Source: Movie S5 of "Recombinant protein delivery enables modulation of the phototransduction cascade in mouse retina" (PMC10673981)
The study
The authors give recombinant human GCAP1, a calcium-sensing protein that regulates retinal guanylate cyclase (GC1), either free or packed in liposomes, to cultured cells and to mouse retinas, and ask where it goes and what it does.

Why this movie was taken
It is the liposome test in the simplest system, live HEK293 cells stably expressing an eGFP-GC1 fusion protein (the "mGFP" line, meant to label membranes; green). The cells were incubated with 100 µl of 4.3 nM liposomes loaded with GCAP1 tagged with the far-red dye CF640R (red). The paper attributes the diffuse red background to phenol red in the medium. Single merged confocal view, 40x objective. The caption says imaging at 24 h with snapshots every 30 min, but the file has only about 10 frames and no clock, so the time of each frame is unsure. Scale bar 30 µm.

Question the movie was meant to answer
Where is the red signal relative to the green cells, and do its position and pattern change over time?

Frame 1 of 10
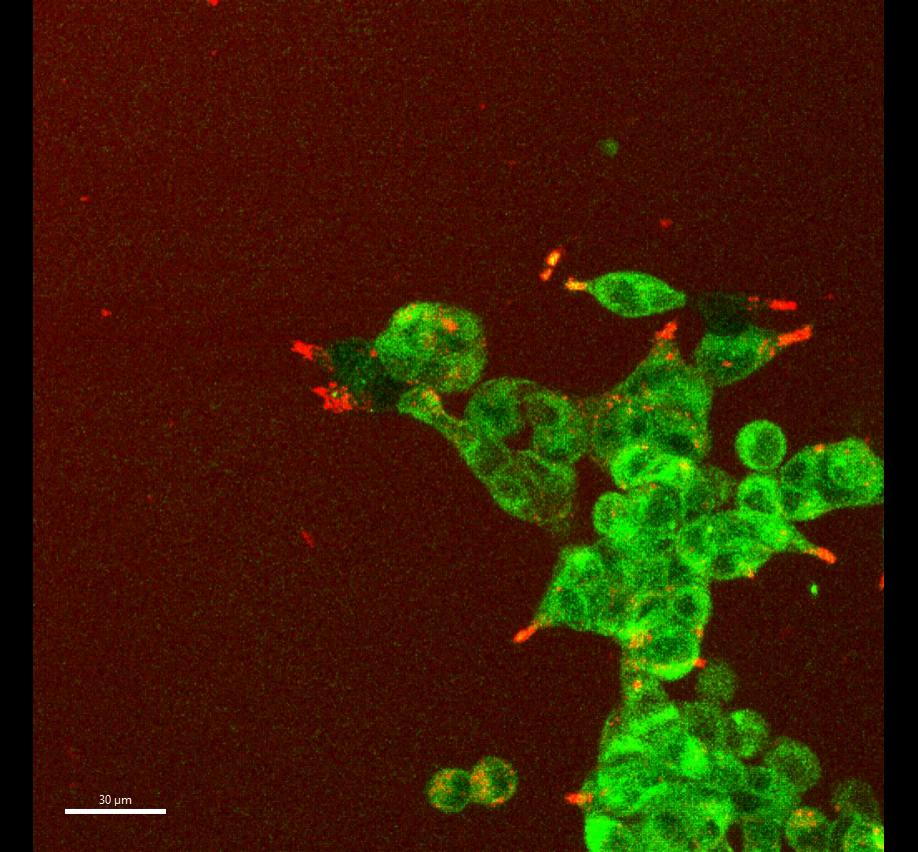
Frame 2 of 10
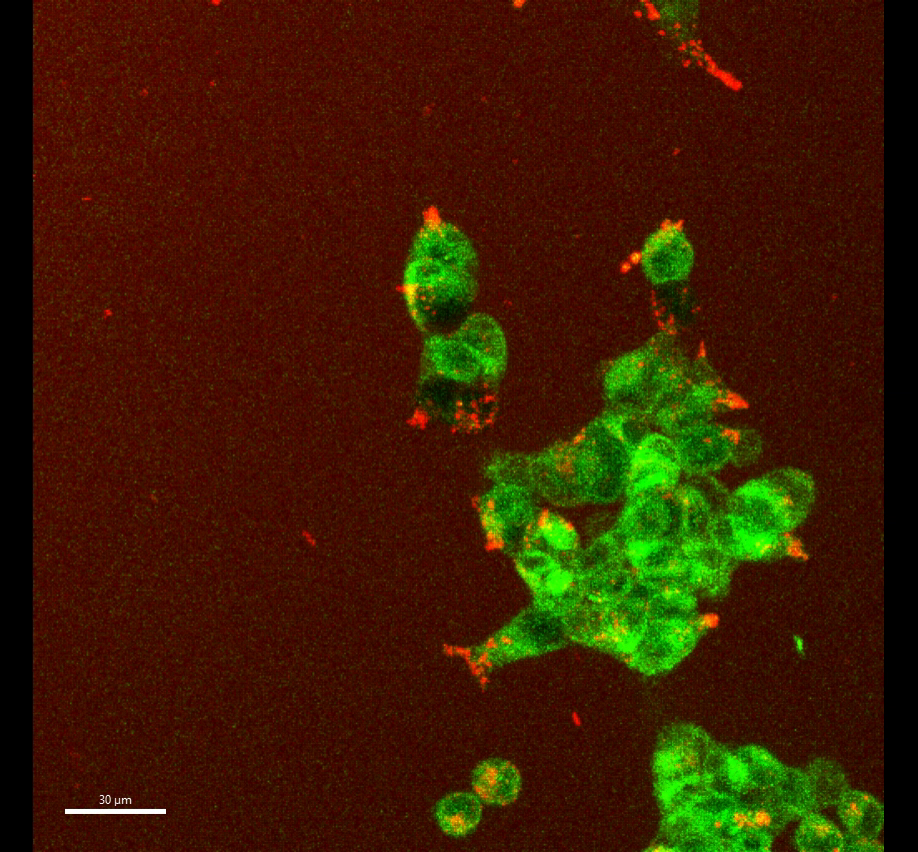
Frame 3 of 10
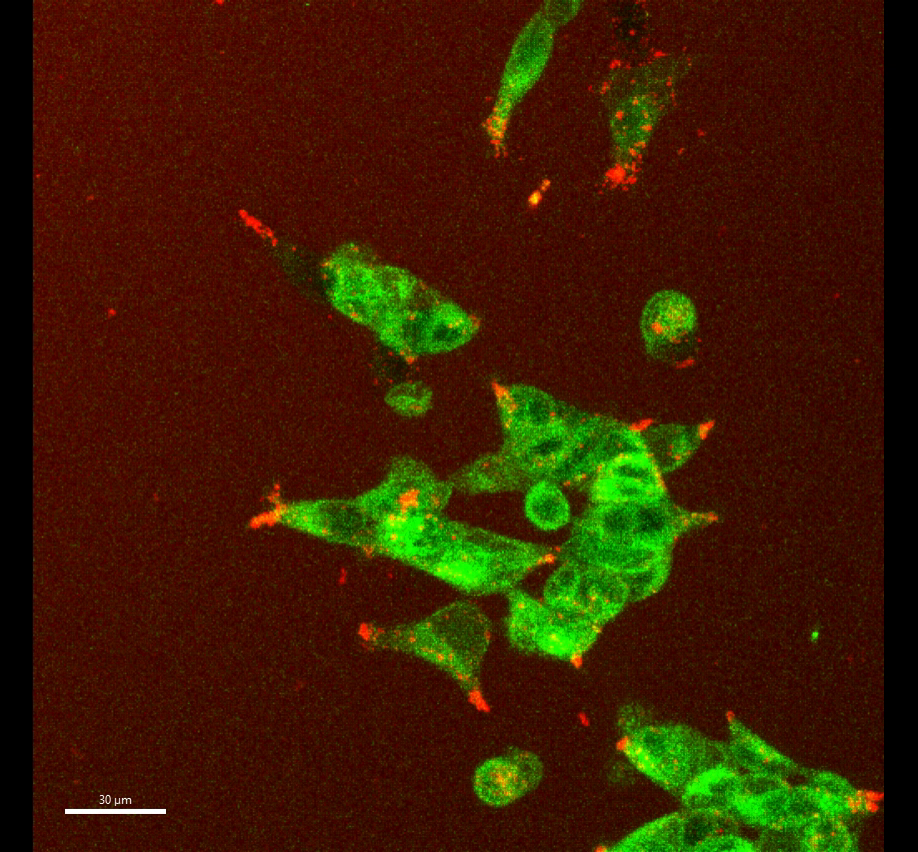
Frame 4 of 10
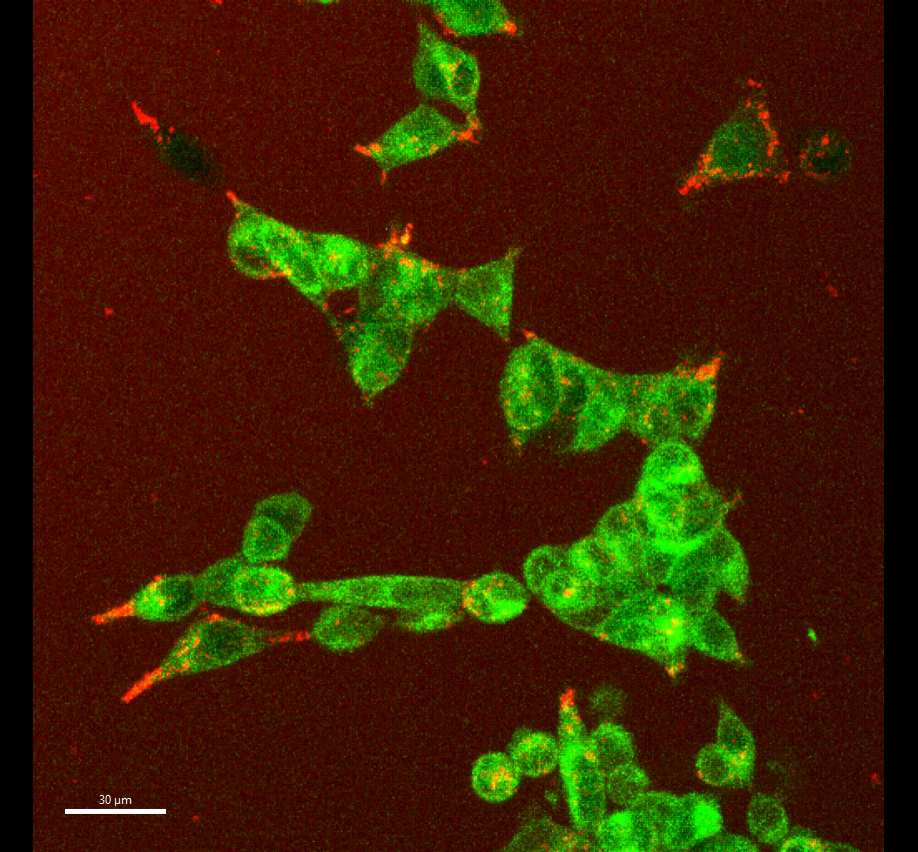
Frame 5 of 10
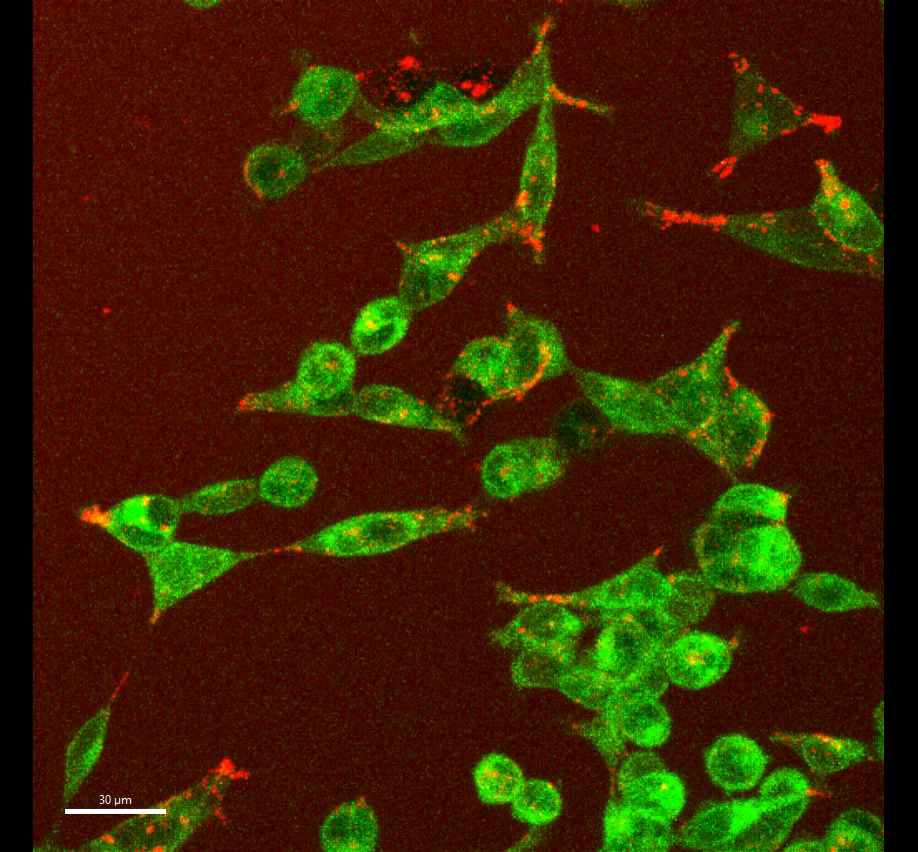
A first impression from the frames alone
GCAP1 shifts from process tips to a few large patches inside cell outlines. Seen: frames 1-4 have capped or coated tapered ends and small body puncta. Frames 8-10 have compact patches, some beside dark nuclei, in both round and spread cells, while some tips remain coated. The notes' measurements put the share lying more than 3 µm inside labelled outlines at about a quarter early and about half late. Inference: surface capture, then endocytosis and gathering in late endosomes or lysosomes. Cell turnover in the field and the single optical plane prevent following this in individual cells. Tip capture may be a holding stage before uptake, which the background does not describe.

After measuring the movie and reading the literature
Liposome cargo builds up inside cell outlines
In one field of cells, red protein carried by liposomes at first mostly coats tips and edges, and by about a day most cell outlines hold more than their even share of it in their interior, as expected if cells swallow and store it, though swallowing itself was not tested.

What decides the mechanism was not available: a compartment marker, a surface quench, an uptake block, a z-stack or a tracked cell. Uptake and movement from tips to interior are therefore inference, from one field.

What is seen is a change in where the red lies. Early, red coats tapered ends and edges, with specks over bodies. Late, compact patches lie within outlines, some beside dark nuclei, while some tips stay coated. Outlines whose interior holds more than an even share of their red number 5 of 17 in frames 1-4, 13 of 22 in frames 5-7 and 22 of 27 in frames 8-10. The interior share of all red rises from about 0.35 to 0.54-0.61, in nine of nine threshold pairs, although the interior forms a smaller fraction of the outlines late. Red per interior area rises about fourfold.

Several measurements cut against the first reading. Patches become more frequent per area above 5 µm², but are not fewer, and the proportion of outlines with a large patch hardly changes (13 of 21, then 21 of 30). Small outlines show no significant rise in enrichment. Tip-zone red falls only modestly, while interior and total red rise by more, so a transfer out of tips is not shown. Seven frames cannot reach conventional significance on their own.

The movie is probably a projection: the paper's matching planes at 4, 7 and 24 h, visibly frames 1, 5 and 8, show thinner cells with fewer body spots. Projection can make surface material look internal. Free protein, which the authors place outside cells, also drifts inward in its movie, and its large interior patches increase, though at far lower density. It also overlies cells in a low plane. Against projection as the whole story, the 24 h liposome plane keeps large patches beside nuclei.

I favour endocytosis with endolysosomal build-up at about 70%, the usual fate of liposomes, with surface material in projection as the main rival at about 20%.

The paper already reports surface signal at 4 h, cytosolic signal at 7 h and a more diffuse signal from about 24 h, with line profiles. What remains is the tip and edge site, the population measure, and late patchiness where the text emphasises release while admitting persisting puncta. This is a modest addition of a known kind.

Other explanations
1. Surface aggregates above or below cells, seen in projection: about 20% as main cause. For: free protein drifts inward too and overlies cells in a low plane. Against: patches persist beside nuclei in the 24 h plane; enrichment clearly above 1 is seen only with liposomes apart from S3 frame 1, which holds very few spots.
2. Change of cells and geometry as the cluster disperses: 5% as sole cause. For: weak frame-to-frame correlation; small-outline enrichment p=0.45. Against: geometry-normalised rise and density rise in small outlines, 7.8 to 18.4, p=0.016.
3. Cytosolic release, the paper's 24-48 h reading: 5% as explanation of patches. Against: late signal here is patchy, and the paper says puncta persist.
4. Dying cells binding red material: some non-green cells are speckled, but many late patches lie in green outlines. Minor.

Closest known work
Nearest: PMC10673981 (opened, source), same field: surface then cytosol. Left as new: a population measure, the edge/tip site of early red, and more large interior patches per area late.
PMC11469107 (opened, passages): review; liposomes and vesicles mostly enter by endocytosis and accumulate in lysosomes. Same general route; differs in cargo and cells; no filopodial capture passage returned.
PMC11257967 (opened, passages): protrusion and vesicle review; nothing found there on capture at tips then inward movement.
PMC9043121 (abstract only): endocytic sequestration of particles.
Filopodial 'surfing' of vesicles and viruses is recalled only; three searches did not retrieve the primary paper.

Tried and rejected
Geometry alone: rejected by normalising to an even spread. Green fading: trend survives three green thresholds. Red background or saturation: flat. 'Fewer patches': rejected. 'More outlines have a large patch': not supported, 13/21 vs 21/30, p=0.56. Bulk loss from tips: weak only. Pure projection artefact: less likely, not excluded. Cell tracking not attempted; adjacent frames correlate poorly. A check returned no output and was redone as a check, whose late S3 per-frame rows were cut off; a check supplies S3 interior values.

